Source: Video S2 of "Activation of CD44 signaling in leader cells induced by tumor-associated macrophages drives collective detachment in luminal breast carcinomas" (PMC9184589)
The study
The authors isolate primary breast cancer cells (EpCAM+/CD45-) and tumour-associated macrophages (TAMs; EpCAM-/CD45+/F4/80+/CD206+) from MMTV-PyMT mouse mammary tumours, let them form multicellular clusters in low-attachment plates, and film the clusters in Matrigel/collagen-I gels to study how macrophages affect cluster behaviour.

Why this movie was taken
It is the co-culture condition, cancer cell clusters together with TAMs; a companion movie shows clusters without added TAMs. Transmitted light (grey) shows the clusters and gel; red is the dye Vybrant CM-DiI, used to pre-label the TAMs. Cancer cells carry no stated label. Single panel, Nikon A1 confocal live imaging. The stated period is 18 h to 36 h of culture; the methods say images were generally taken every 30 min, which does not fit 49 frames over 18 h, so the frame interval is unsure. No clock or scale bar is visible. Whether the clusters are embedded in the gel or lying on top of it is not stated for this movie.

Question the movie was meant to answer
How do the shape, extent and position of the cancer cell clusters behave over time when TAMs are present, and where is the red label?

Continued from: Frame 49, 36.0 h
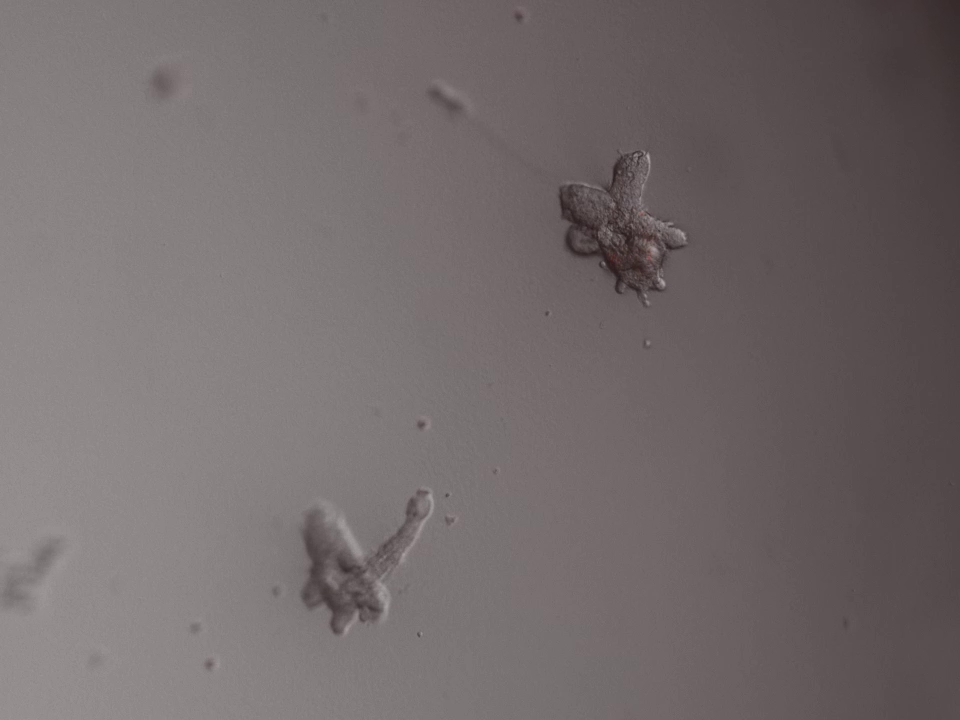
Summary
Both tumour clusters keep anchored bodies and send out multicellular-looking strands, probably driven by actin-based protrusion and integrin traction while cell-cell adhesion holds the bodies together. The upper cluster already has two stalks at 18 h. Its slender stalk lengthens until about 22.5 h, then thins; after 25.1 h its tip jumps ahead about three times faster and becomes an elongated body, probably a leader cell, trailing a thread. It slows to a stall by about 28 h, then reaches outward again near 36 h, with a faint track still visible. The strand left behind thickens into a broad lobe, and the neighbouring stalk's clear cap fills with textured material without further advance.

In the lower cluster, a side lobe reorients, becomes a clear sphere, and emerges on a new stalk from about 24.8 h. This lengthens until about 28 h, pauses while filling, then extends again from about 34 h until it rivals the body in length. Gel particles converge on both clusters throughout, by up to about a fifth of a cluster length, while distant ones stay still; MMTV-PyMT organoids pull collagen inward similarly (PMC11161601).

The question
With TAMs present, both clusters become more irregular and extend farther, but their bodies shift by less than about a fifth of their own length. Comparing 18.0 and 36.0 h shows this clearly; 25.9 h shows the leader pulling away and the lower cluster's new stalk. The legend calls this cohesive shedding, yet only the small leader parts from a body here; no whole cluster leaves.

CM-DiI is diffuse in the upper body at 18.0 h, patchy by 22.5 h, and still there at 36.0 h with similar total signal. Its brightest spot moves to the margin beside the broad stalk's root between about 23.6 and 28 h. Label is not evident in the strand tips or leader, nor clearly in the lower cluster; a few scattered single cells, including the one the lower stalk meets, may carry a trace.

In the companion movie without added TAMs, one cluster enlarges by roughly 40% in outline but stays rounded and sends out no strands. The whole field shifts there, so migration cannot be compared. The movie answers the question partly: shape, extent and position are clear for two clusters, label location is limited by weak signal and focus, and with one field per condition it cannot show that TAMs cause the outgrowth.

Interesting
1. Clear, rounded caps fill with textured material, and in the lower cluster renewed extension follows. Pressure-driven swellings might make space for cells or cytoplasm. Moderate confidence in the sequence, low in the mechanism: the upper stalk filled without advancing. Membrane and nuclear reporters, with myosin or osmotic perturbation, would test it.

2. The upper leader speeds up just as its connection thins, and separates from a strand that then broadens; the trail persists to 36 h. Traction may exceed junction strength, leaving a tether or matrix track. Confident about the gap and the jump, unsure about complete detachment. E-cadherin and membrane imaging, collagen reflection imaging and protease inhibition would distinguish these.

3. Small particles vanish at protrusions: one at a spike of the upper cluster between 34.5 and 34.9 h, and one, perhaps a faintly labelled macrophage, at the lower stalk's tip by 36.0 h. Gel traction, uptake or cell joining could explain this. Confident about inward gel movement, low confidence about capture, since depth overlap could hide particles; embedded fluorescent beads, a brighter macrophage label and three-dimensional imaging, with and without contractility inhibition, would test it.

